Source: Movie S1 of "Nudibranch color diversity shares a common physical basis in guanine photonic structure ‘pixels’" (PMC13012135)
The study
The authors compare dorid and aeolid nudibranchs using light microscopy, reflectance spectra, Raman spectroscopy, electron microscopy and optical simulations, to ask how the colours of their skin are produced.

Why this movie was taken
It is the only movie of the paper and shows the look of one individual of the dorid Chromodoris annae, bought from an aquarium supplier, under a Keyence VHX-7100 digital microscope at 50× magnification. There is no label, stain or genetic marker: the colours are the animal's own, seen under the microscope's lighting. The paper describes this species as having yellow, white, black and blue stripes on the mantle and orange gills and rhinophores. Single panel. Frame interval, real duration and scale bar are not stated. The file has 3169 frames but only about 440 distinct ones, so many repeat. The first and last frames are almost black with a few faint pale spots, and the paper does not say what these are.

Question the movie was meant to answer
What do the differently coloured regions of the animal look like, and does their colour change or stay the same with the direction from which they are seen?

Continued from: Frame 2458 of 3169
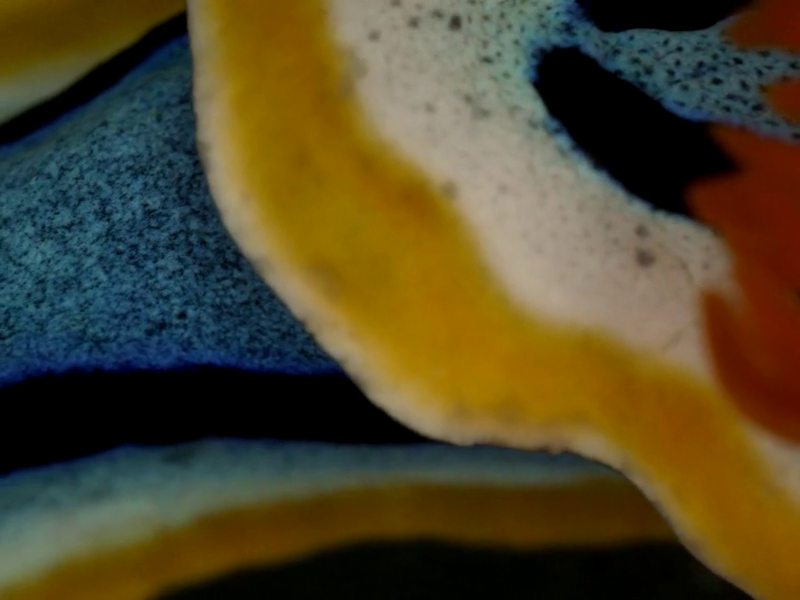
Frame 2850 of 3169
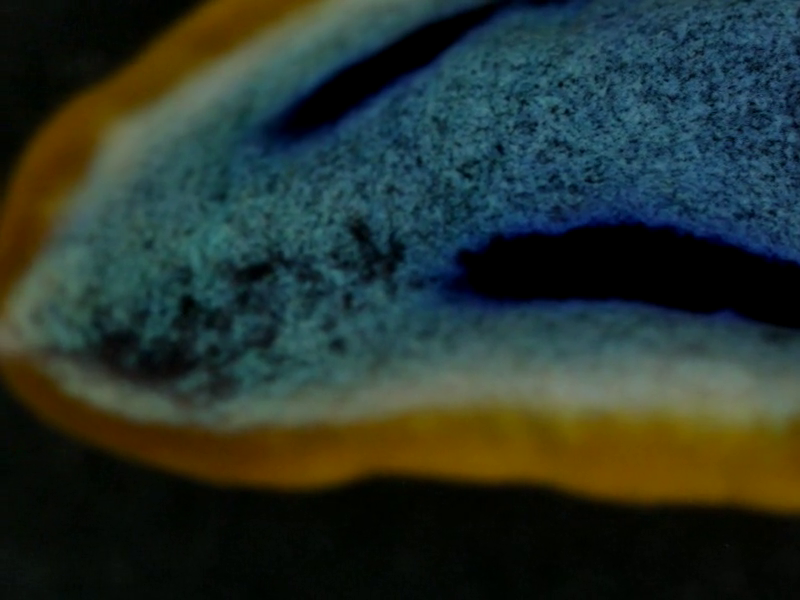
The slug keeps moving forward, and the mantle edge leaves the view as the tail follows almost to its tip. The skin crosses the view faster in the second half, but the animal itself does not speed up. Faint surface spots beside the tail first drift backward and then reverse, later covering about two fifths of the tail's distance, so the apparent acceleration is a moved view. Against those spots the body glides on steadily, slightly slower toward the end. The rightward turn also continues, by about 20 degrees, and fades in the last third, while the tail keeps its shape and drifts slightly toward the animal's left. This fits a tail carried along on the gliding foot.

The paired black stripes taper out before the tip, where fine flecks give way to coarse, merging black blotches. The skin between these blotches is teal, while finely flecked skin farther forward is bluer. Black content alone therefore does not set hue; scatterer size, spacing or thickness probably matters too. The gradient and the deep-blue stripe borders travel with the tissue.

The tail's yellow margin remains brownish well beyond the mantle, so mantle shading alone cannot explain it; lower lighting or denser pigment could. Angle dependence remains poorly tested.

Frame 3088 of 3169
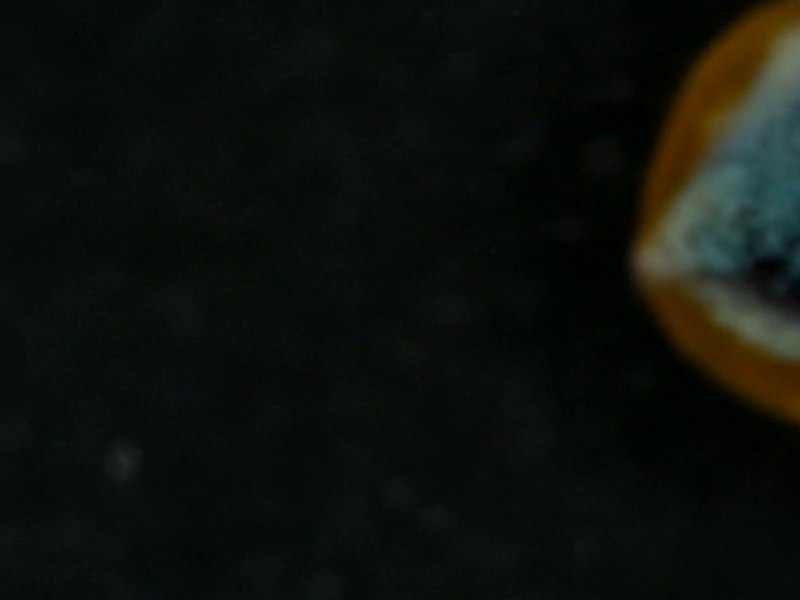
The slug is leaving the view tail last, but most of this displacement is a moved view rather than crawling. Faint background spots shift the same way as the tail throughout the interval and cover nearly three quarters of its distance. The remaining quarter, with a slight drift toward the animal's left, fits continued slow gliding on the foot, at less than half the pace it kept through the middle of its passage. The tail's faster exit at the end comes mainly from the view, which more than doubles its speed.

The tail keeps its shape and the spacing between its tip and stripe ends, with no sign of active contraction. Its yellow margin browns toward the tip and is interrupted there by a pale pinkish point. This gradient travels with the tissue, favouring local pigment, thickness or slope over position under the lamp.

The teal skin and merging black blotches also hold their pattern. Across the movie, hue follows the tissue through movement and turning, but the blue never tilts enough to establish angle-independence; that needs angle-resolved measurements.

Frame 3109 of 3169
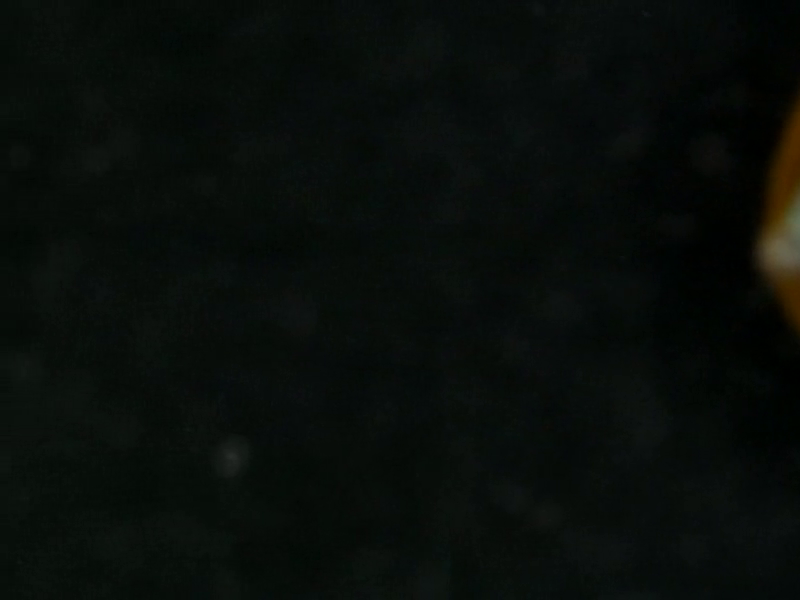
The slug's tail tip nearly leaves the view, mostly because the view itself is moving. Several faint background spots shift together in the tail's direction, covering about 85% of its distance. The remaining seventh is probably slow forward gliding on the foot. Its absolute pace matches the one kept earlier in the tail's departure, when the view moved less than half as fast. Parallax from a tail lying nearer the lens would instead have grown with the view's speed. The tiny sideways shift is shared by the spots, so here there is no leftward drift by the animal.

The tip keeps its outline, with no sign of muscular contraction or recoil. The yellow margin remains brownish and is still broken by the pale pinkish point, suggesting locally sparse yellow pigment or thin tissue there. These colours stay fixed to the tissue, but the tail translates without visible tilt, so this departure adds nothing to the angle test.

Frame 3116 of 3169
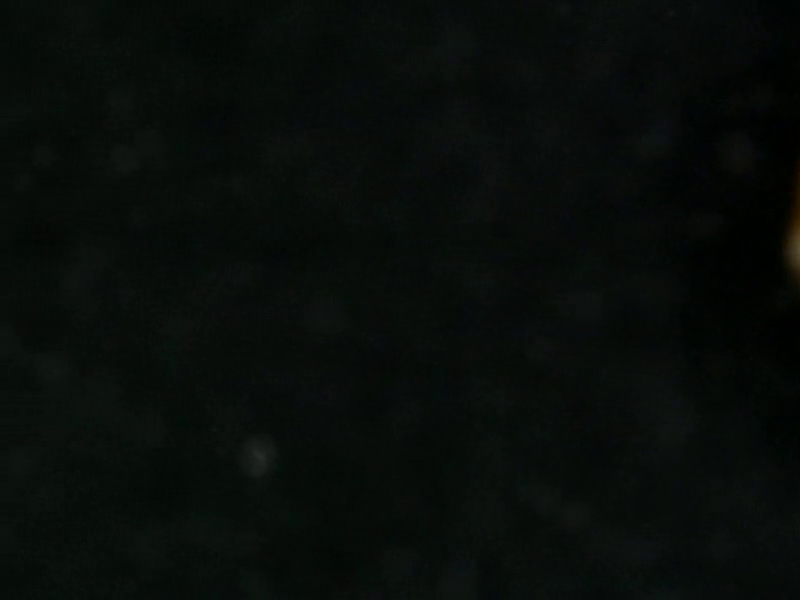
The slug's tail tip has almost left the view, and nearly all of this displacement is again a moved view. The background spots shift the same way as the tip and cover nearly nine tenths of its distance. The small remainder has the same pace as in the steps before, so the animal is probably still gliding slowly forward on its foot, although over so short a step the difference is close to the limit of these blurred edges.

Only a sliver of yellow margin and the pale point remain, and the tip shows no visible bend or contraction. Neither the tip nor the background spots dim measurably, so there is no change in skin colour or lighting to explain here. The blue skin is out of view, so the angle question stays open.

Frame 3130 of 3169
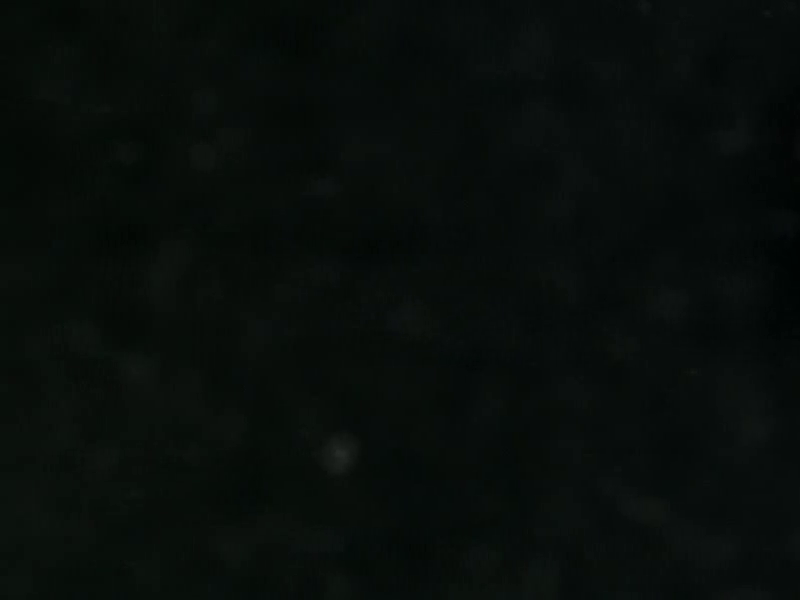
The slug is now out of view: the last yellow of its tail disappears early in this interval, carried off mainly because the view keeps moving. The background spots shift together in near-equal steps and keep their arrangement, so they behave as particles fixed to the surface, and none drifts independently.

The dark patch beside the tail persists after the tail has gone and shifts about as far as the spots. If it is the tail's shadow, as I suggested at the start, the tail was moving little over these steps. The patch's edge is too vague to exclude the slow gliding seen just before.

The remaining spots hold the same brightness, so the lighting is steady. With no skin visible, this interval adds nothing on colour or its angle dependence.

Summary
The slug's skin works as a fixed mosaic of colour, carried by a flexible body. The animal enters as a yellow edge moving past stationary spots (frames 1–64), which shows true locomotion, probably mucus-assisted gliding on the hidden foot. Its head turns about 20 degrees to its left as it enters, and both orange rhinophores are in view by frame 456. It then bends rightward (491–862, fastest by 764), probably by asymmetric body-wall contraction, and the rhinophores partly change pose on their own. After a break in the turn (862–1121) the trunk follows the same rightward curve through the deep-blue waist (crossing the view by 1716), the spread gills (1814–2045), the hind mantle and the tail (2241–2850). Faint surface spots separate crawling from a moved view where they are visible: the slug's own travel dominates through the middle (1121, 1716), whereas the view supplies nearly three quarters or more of the tail's departure (3088–3116). Assuming evenly spaced frames, the crawl is fastest on entry and slowest at the end; real speeds are unknown.

Flecks, blotches and hue boundaries travel with the tissue, with no visible rapid colour change. Blue, teal and white grade into one another beside dark material, consistent with small reflectors of varying amount or size over an absorber. Yellow and orange behave more like pigment. Neither material is resolved here.

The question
The movie answers partly. It shows clearly what the regions look like: yellow margin, white band, blue-to-teal skin speckled with black, solid black stripes, and orange rhinophores and gills (frames 764, 1716, 2045, 2850). Angle dependence is tested only weakly. Orange holds as rhinophores change pose (596–764) and across differently facing gill plumes (2045), a modest test. Blue and teal hold through turning and travel (491–2045): followed patches keep their hue within about 8 degrees, less than the roughly 20 degrees between teal back and blue waist, and much of the small drift toward blue probably comes from uneven lighting, since the empty field shows the same gradient. But that skin mostly rotates in its own plane. Purplish slopes (764, 1814) leave some angle dependence possible. The movie is consistent with largely steady colour but cannot prove it, nor separate pigment from disordered reflectors. The near-black ends show no skin, but reveal that gradient and the surface spots.

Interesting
1. Deep blue lines much of the black stripes on mantle and tail (764, 1716, 2850). Scatterers may thin or change size over dark material there. The border is well supported, its cause is not; optical fringing may add to it. Microspectra and electron microscopy across one boundary would test this.

2. Skin turns grey-blue or purplish where it rises around the rhinophores and gill pocket (764, 1814). This could be a tilt-driven hue shift or different local structure. The recurrence is fairly sure, the explanation open. Tilting one patch under fixed lighting and measuring spectra, then sectioning it, would separate them.

3. The left rhinophore swings forward by more than the head turns (596–764), and the right later straightens (862). Each may be aimed separately to sample odours. Independent movement is moderately sure, since perspective contributes; sensory purpose is a guess. Filming with a fixed camera while presenting food odour or plain seawater from one side would test it.

